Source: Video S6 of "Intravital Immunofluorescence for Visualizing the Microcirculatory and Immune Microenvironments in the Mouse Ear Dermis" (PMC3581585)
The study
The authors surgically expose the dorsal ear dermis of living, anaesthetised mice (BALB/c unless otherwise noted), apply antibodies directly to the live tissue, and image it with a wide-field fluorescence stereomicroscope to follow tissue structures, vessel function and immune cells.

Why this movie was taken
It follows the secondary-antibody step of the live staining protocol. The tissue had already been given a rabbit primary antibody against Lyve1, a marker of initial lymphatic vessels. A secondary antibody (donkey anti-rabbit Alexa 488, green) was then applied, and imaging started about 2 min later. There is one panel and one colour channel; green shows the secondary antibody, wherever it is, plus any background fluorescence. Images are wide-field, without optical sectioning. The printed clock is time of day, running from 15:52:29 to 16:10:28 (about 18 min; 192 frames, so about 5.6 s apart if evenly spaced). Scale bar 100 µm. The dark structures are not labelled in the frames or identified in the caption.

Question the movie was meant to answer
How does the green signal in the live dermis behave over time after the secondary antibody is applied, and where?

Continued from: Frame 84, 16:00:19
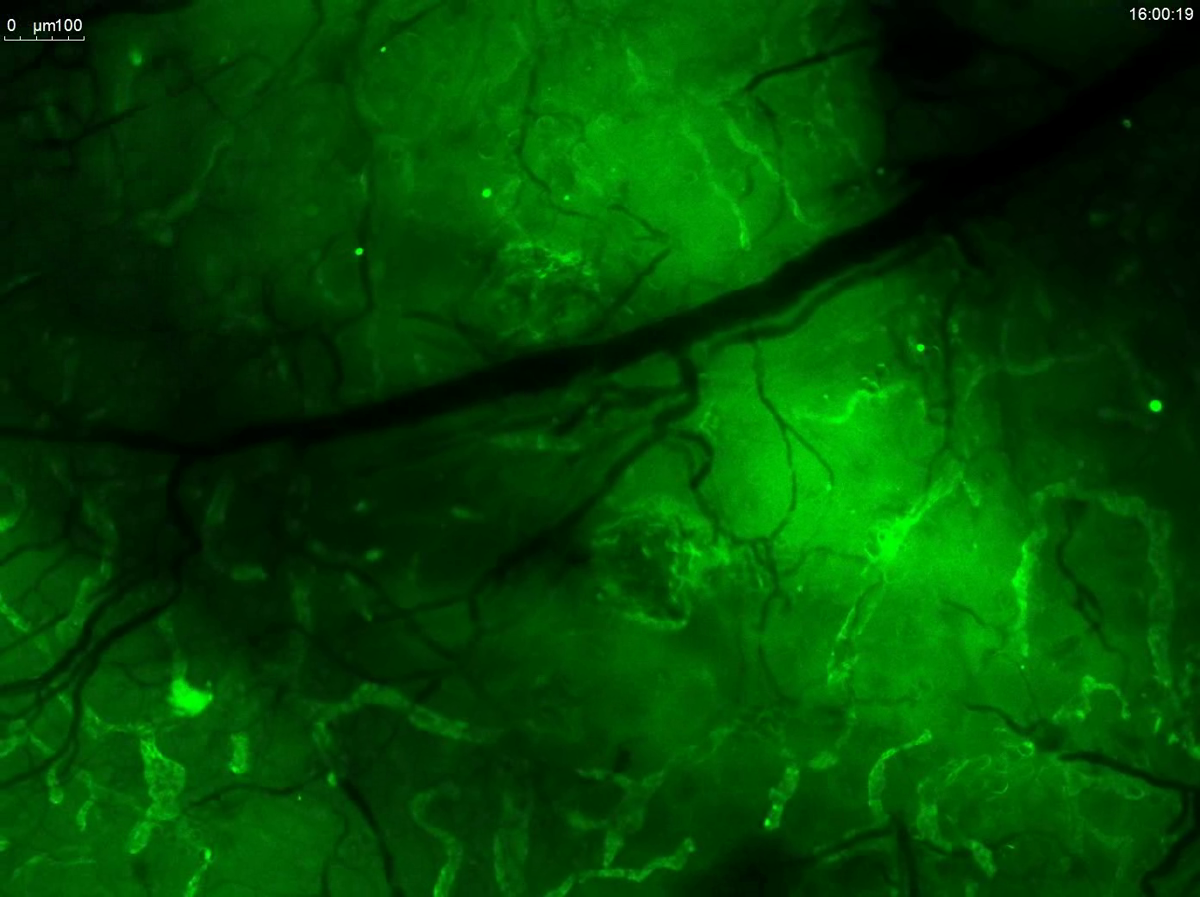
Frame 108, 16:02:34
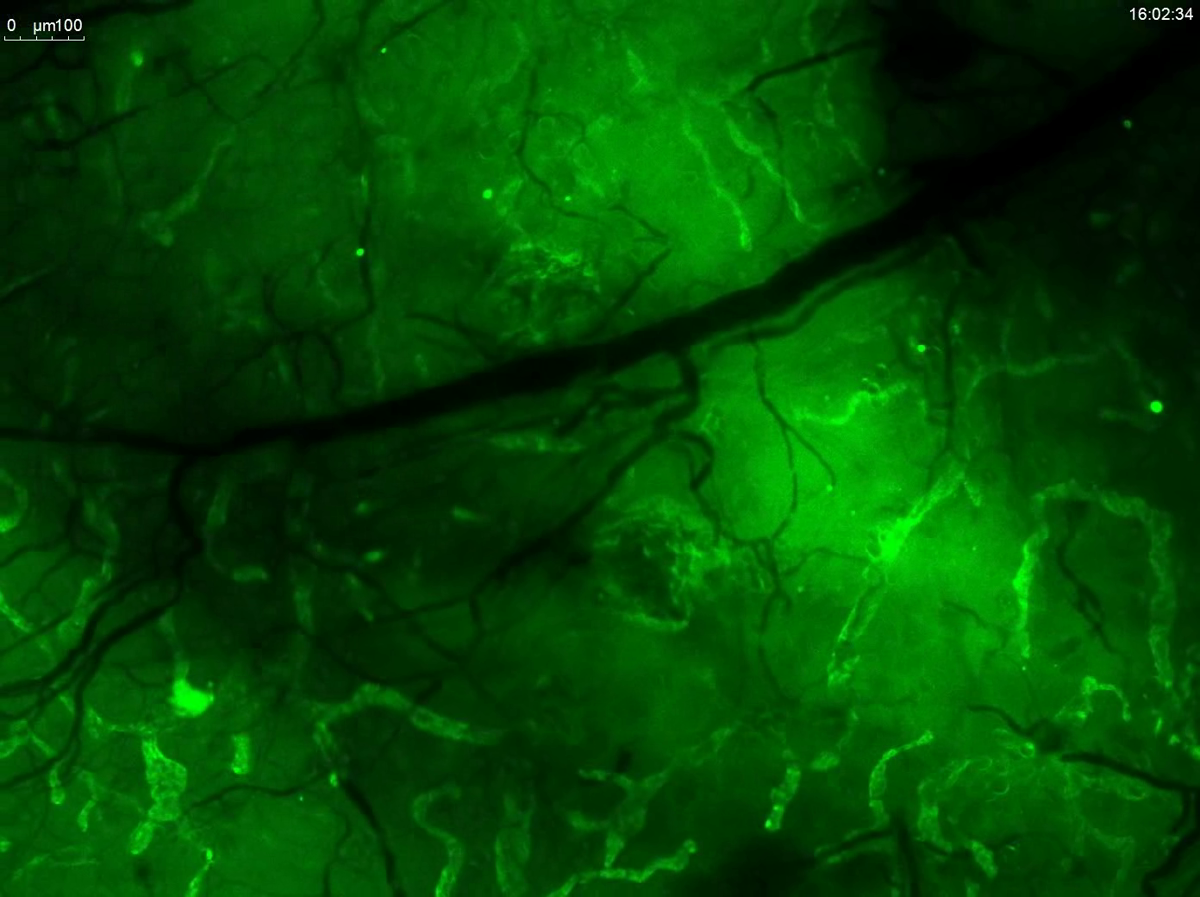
The secondary antibody is still being retained on the likely lymphatic walls some 12 min after application, and the late gains stand out in the dim dermis across the trunk. There, a slanting tube about 150 µm long strengthens gradually and ends in a slightly swollen tip. That shape would suit a blind-ended initial lymphatic, although the vessel may simply dive out of focus. The arch and the curved tubes beside the trunk's branches also gain wall contrast along unchanged paths, as expected for continued binding rather than lumen flow.

That dim dermis needs a caution: its diffuse signal rises by about another 30%, and its looping blood vessel sharpens too. Antibody may be permeating this slower-staining tissue, but a change in tissue height or overlying fluid could add to both effects, so not all of that gain is new binding. In the brightest dermis the haze and the larger fibrous patch both fade by about 5%, which keeps the wall gain selective there.

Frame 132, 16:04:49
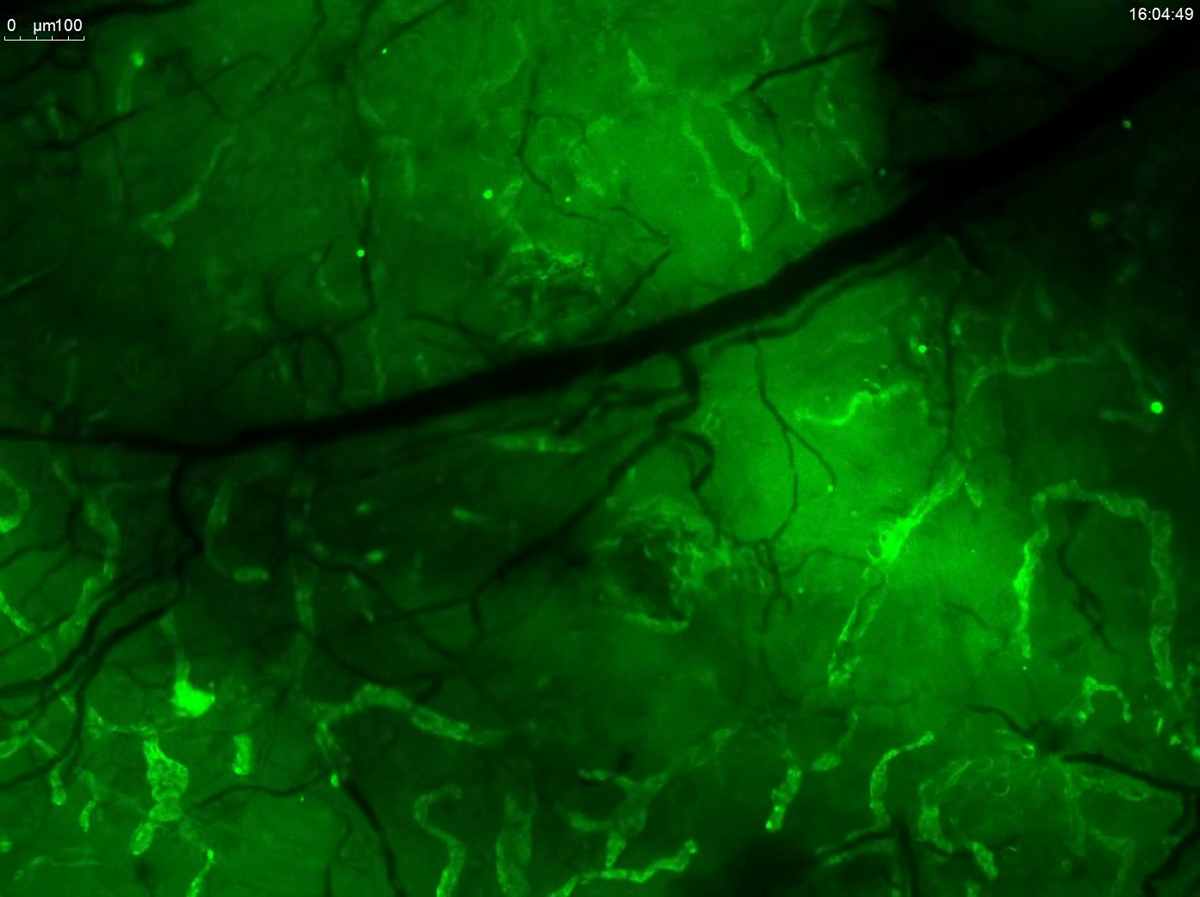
The secondary antibody keeps binding in a slower phase: the likely lymphatic network is mostly laid out, and how it gains contrast now differs by place. Over the brightest dermis the haze declines by about 8% across these 135 s while the tube slanting through it loses only about half as much, so its walls stand out better mainly because the background falls. Antibody that stays on walls as the surrounding pool fades is probably bound, although bleaching of the haze could contribute. The crown of the arch and the branched tube farthest from the trunk instead grow brighter themselves, by a few per cent, as continued binding would do. The lower part of the slanting tube shows two bright edges around a dimmer core, which fits endothelial wall staining.

A faint side branch becomes clearer where it meets the thin tube beyond the brightest dermis, and weak short pieces emerge across the trunk, probably deeper or less accessible Lyve1-positive walls. In the dimmest dermis across the trunk the diffuse signal gains only about 5%, so its earlier rise has nearly stopped and is weak evidence for progressive antibody permeation.

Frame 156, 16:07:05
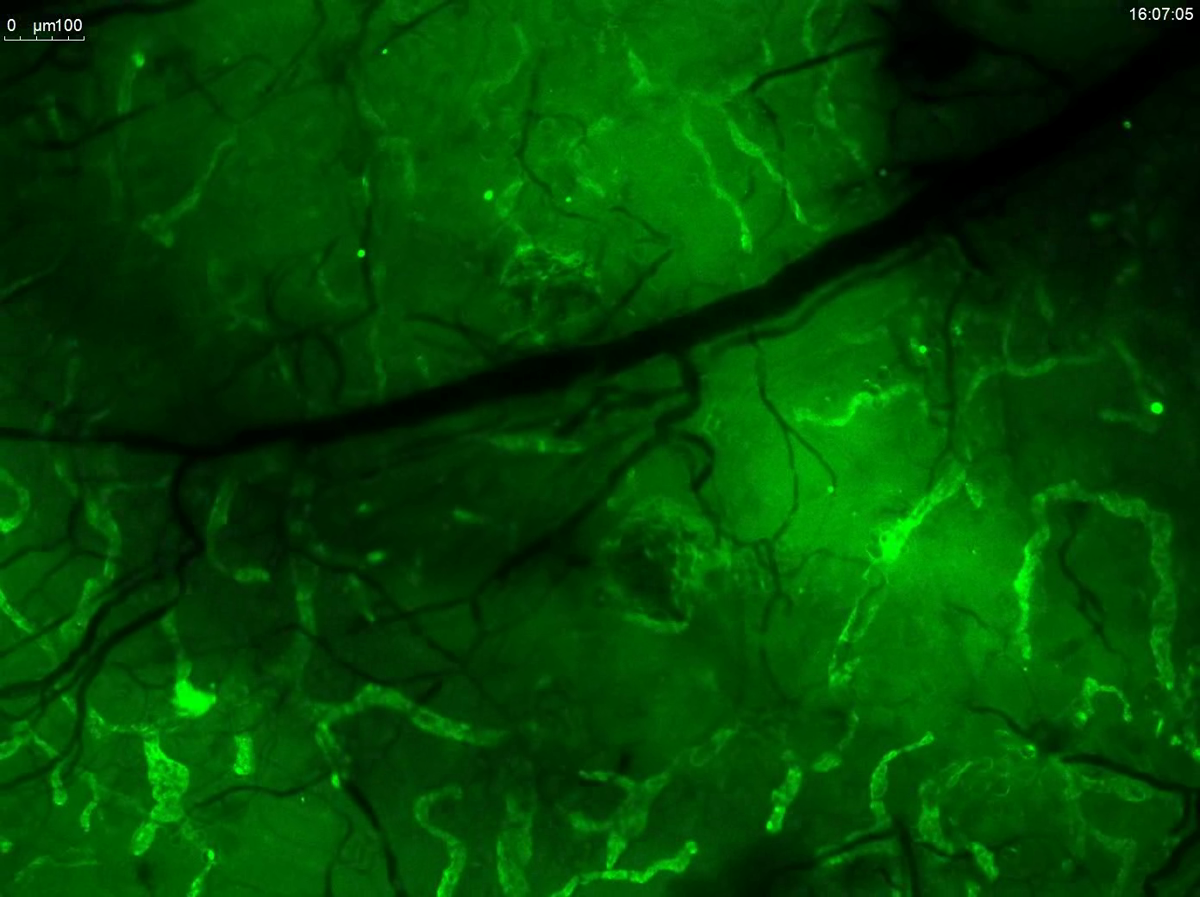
The secondary antibody keeps gaining on the likely lymphatic walls about 17 min after application, with no sign of a general plateau. Over these 136 s both the arch and the slanting tube gain about 15% in contrast, while the wavy line gains about half that, all along unchanged paths. In the brightest dermis the haze falls by roughly 6%, so much of the improvement there comes from loss or bleaching of unbound antibody and background. The arch's crown, however, becomes brighter in its own right.

The dermis at the margin farthest from the trunk now starts to brighten as a whole: near that edge the matrix gains up to about a quarter, and the tubes in it rise with it, faster than before. Across the trunk, a thin, broken strip near the dark edge of the tissue also becomes easier to follow as its surroundings lighten. Fresh antibody entering these edges could do this, but so could a change in the fluid layer or tissue height that lets more light through.

The larger fibrous patch fades by about 6%, and the dark vessels keep their calibre without general wall staining, so the selectivity holds.

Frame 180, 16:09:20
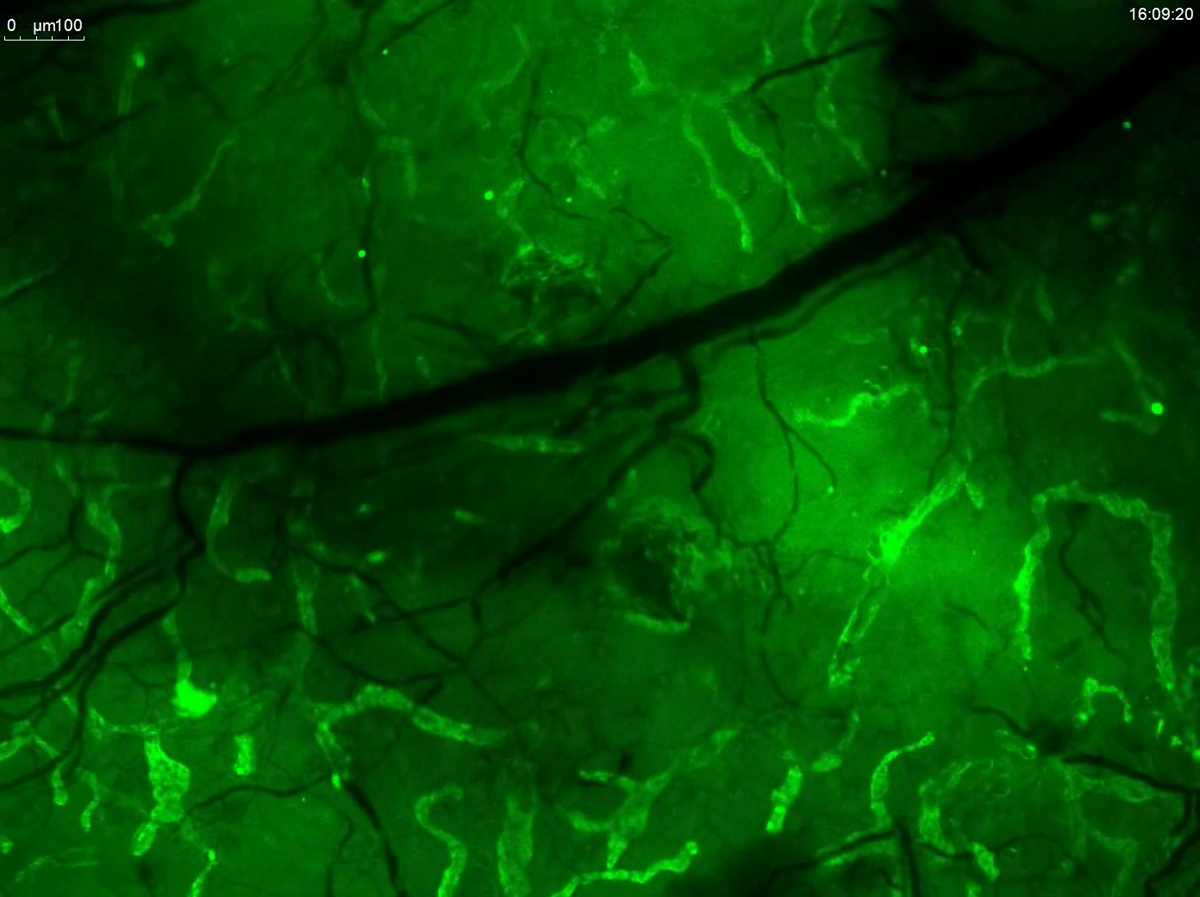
The main change about 19 min after application is a broad brightening of the dermis on the side of the branched tubes. The diffuse signal climbs by about 20-30% near the margin farthest from the trunk and by about 10% beside the large fibrous patch, spreading inward from that margin. It covers a few hundred micrometres in a couple of minutes. IgG diffusion is slowed in collagen-rich tissue, to about a third to a half of its free rate in one set of tumours (PMC2746604), so diffusion alone seems too slow. Antibody-laden fluid moving over or into the tissue, or a change in tissue height, is more likely.

Binding has not levelled off. The arch gains a further 12-18% in contrast, and the tubes in the brightening region gain more, although there some tubes and matrix rise almost in proportion, as extra light would also produce. The wavy line and the slanting tube gain only about 8%, so sites in the brightest dermis may be nearer to filled.

The dimmest dermis across the trunk meanwhile loses about 10% of its diffuse signal, so its earlier rise was at least partly reversible. A fine blood vessel beside the patch stands out better against its brighter surroundings; flow is not resolved.

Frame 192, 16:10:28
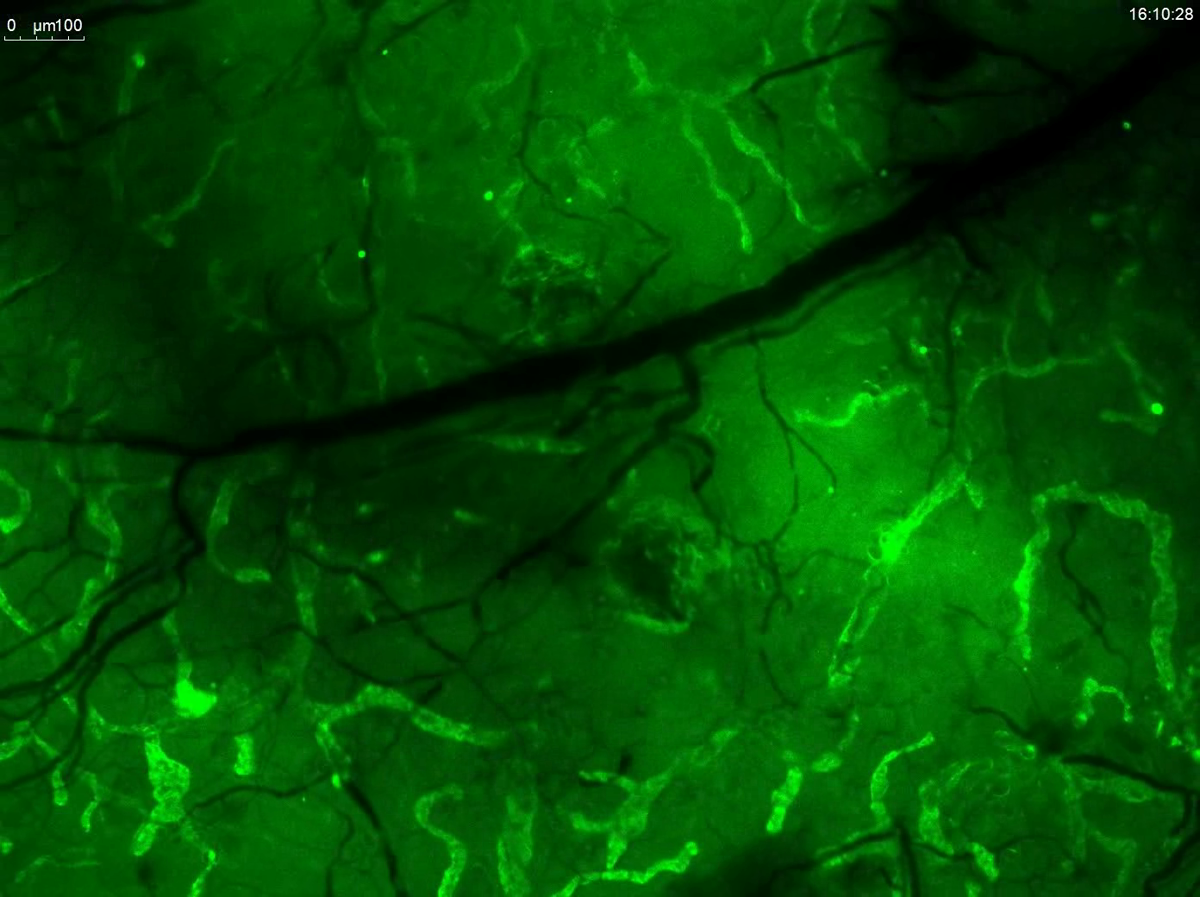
The secondary antibody is still gaining slowly on the likely lymphatic walls about 20 min after application. Over these 68 s the arch, the wavy line, the slanting tube and the strips across the trunk keep their paths and speckled margins, and their contrast grows by a few per cent, more at some tubes in the dermis farthest from the trunk. Antibody held by anti-Lyve1 on anchored lymphatic endothelium would give these fixed paths; complete filling of the sites is not shown.

The diffuse signal in the dermis farthest from the trunk climbs by about another 10% and reaches further toward the trunk, while the brightest haze stays level. Some margin tubes now gain no faster than the matrix around them, so part of this rise is probably unbound antibody or a change in fluid or tissue height rather than binding. Beside the large fibrous patch, a fine blood vessel and its short hooked side branch look darker against this brighter matrix. Their shape, including a gap in the dark column, is unchanged, so the vessel itself need not have altered.

Across the movie, signal built up gradually on fixed tubes while most dark vessels stayed unstained, which favours selective Lyve1 labelling over dye filling lumens.

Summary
Initial lymphatics drain fluid and cells from the dermis, and their endothelium carries Lyve1. Rabbit anti-Lyve1 should mark accessible sites, and the fluorescent secondary antibody then enters the matrix and is retained where it binds. At 15:52:29, about 2 min after application, diffuse haze and two fibrous patches dominated and no lymphatic network stood out. By 15:54:50, speckled tube segments had appeared, mainly in the dermis farthest from the trunk. By 15:58:02 they were stronger, and an arch beside a small blood vessel and strips across the trunk had become traceable. By 16:04:49 many were well-defined tubes, including dimmer ones near the trunk's branches. Wall contrast kept rising to 16:10:28, more slowly at many sites.

The brightest haze fell by about 30%, levelling off near 16:07, and the fibrous patches faded by about 35-43%, through antibody loss, bleaching or both. Elsewhere the diffuse signal rose: across the trunk between about 15:58 and 16:04, partly reversing later, and from the margin farthest from the trunk after about 16:05. The dark vessels, probably blood vessels, kept their layout without general wall staining.

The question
The signal changes from diffuse haze to selective, lasting labelling of tubular walls that are probably initial lymphatics. Segments are visible within about 4–5 min of application and build up along fixed paths. Binding slows but does not reach a clear plateau by 20 min: in the last few minutes one limb of the arch gains contrast at about half its early rate, and its crown gains as fast as before. In the brightest dermis most of the gain in contrast comes from falling haze; outside it, the walls themselves brighten. Stable paths and bright margins favour wall binding over lumen filling.

The movie therefore answers where and when clearly, but shows Lyve1 specificity only partly: there is no control without primary antibody and no second lymphatic marker. Illumination flicker, regional brightness changes, focus shifts and wide-field blur also prevent precise binding kinetics.

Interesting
1. Tubes become visible at different times, several minutes apart. Antibody may penetrate some dermis slowly, or Lyve1 density may vary. The stagger is clear, its cause uncertain. Depth-resolved imaging with a directly labelled anti-Lyve1 and an inert labelled IgG could separate access from abundance.

2. Lymphatic walls look speckled, and many tubes appear as short pieces, some with blunt ends. In mouse ear lymphatic capillaries, Lyve1 lies on lobed stretches of membrane between interrupted junctions, and collecting vessels lack it (PMC12058511). That could contribute to uneven walls and interrupted tubes, though antibody clustering, true blind tips or vessels leaving focus could also contribute. The pattern is clear, its meaning uncertain. Confocal stacks with podoplanin and VE-cadherin, plus labelled Fab fragments, would help.

3. The fibrous patches fade while the tubes brighten, and the larger patch develops a darker core. This could reflect washout of loosely trapped antibody, bleaching of autofluorescence or changing focus. The fading is certain, the cause is not. Imaging before secondary application, with an isotype control and varied exposure, would distinguish these.

4. Late in the movie a diffuse brightening spreads inward from the margin farthest from the trunk, lifting matrix and tubes together. It moves faster than IgG diffusion would easily explain, so fluid carrying antibody or a change in fluid depth or tissue height is more likely. The rise is clear, its cause is not. An inert fluorescent tracer of another colour, imaged with the antibody, would tell optical change from delivery.

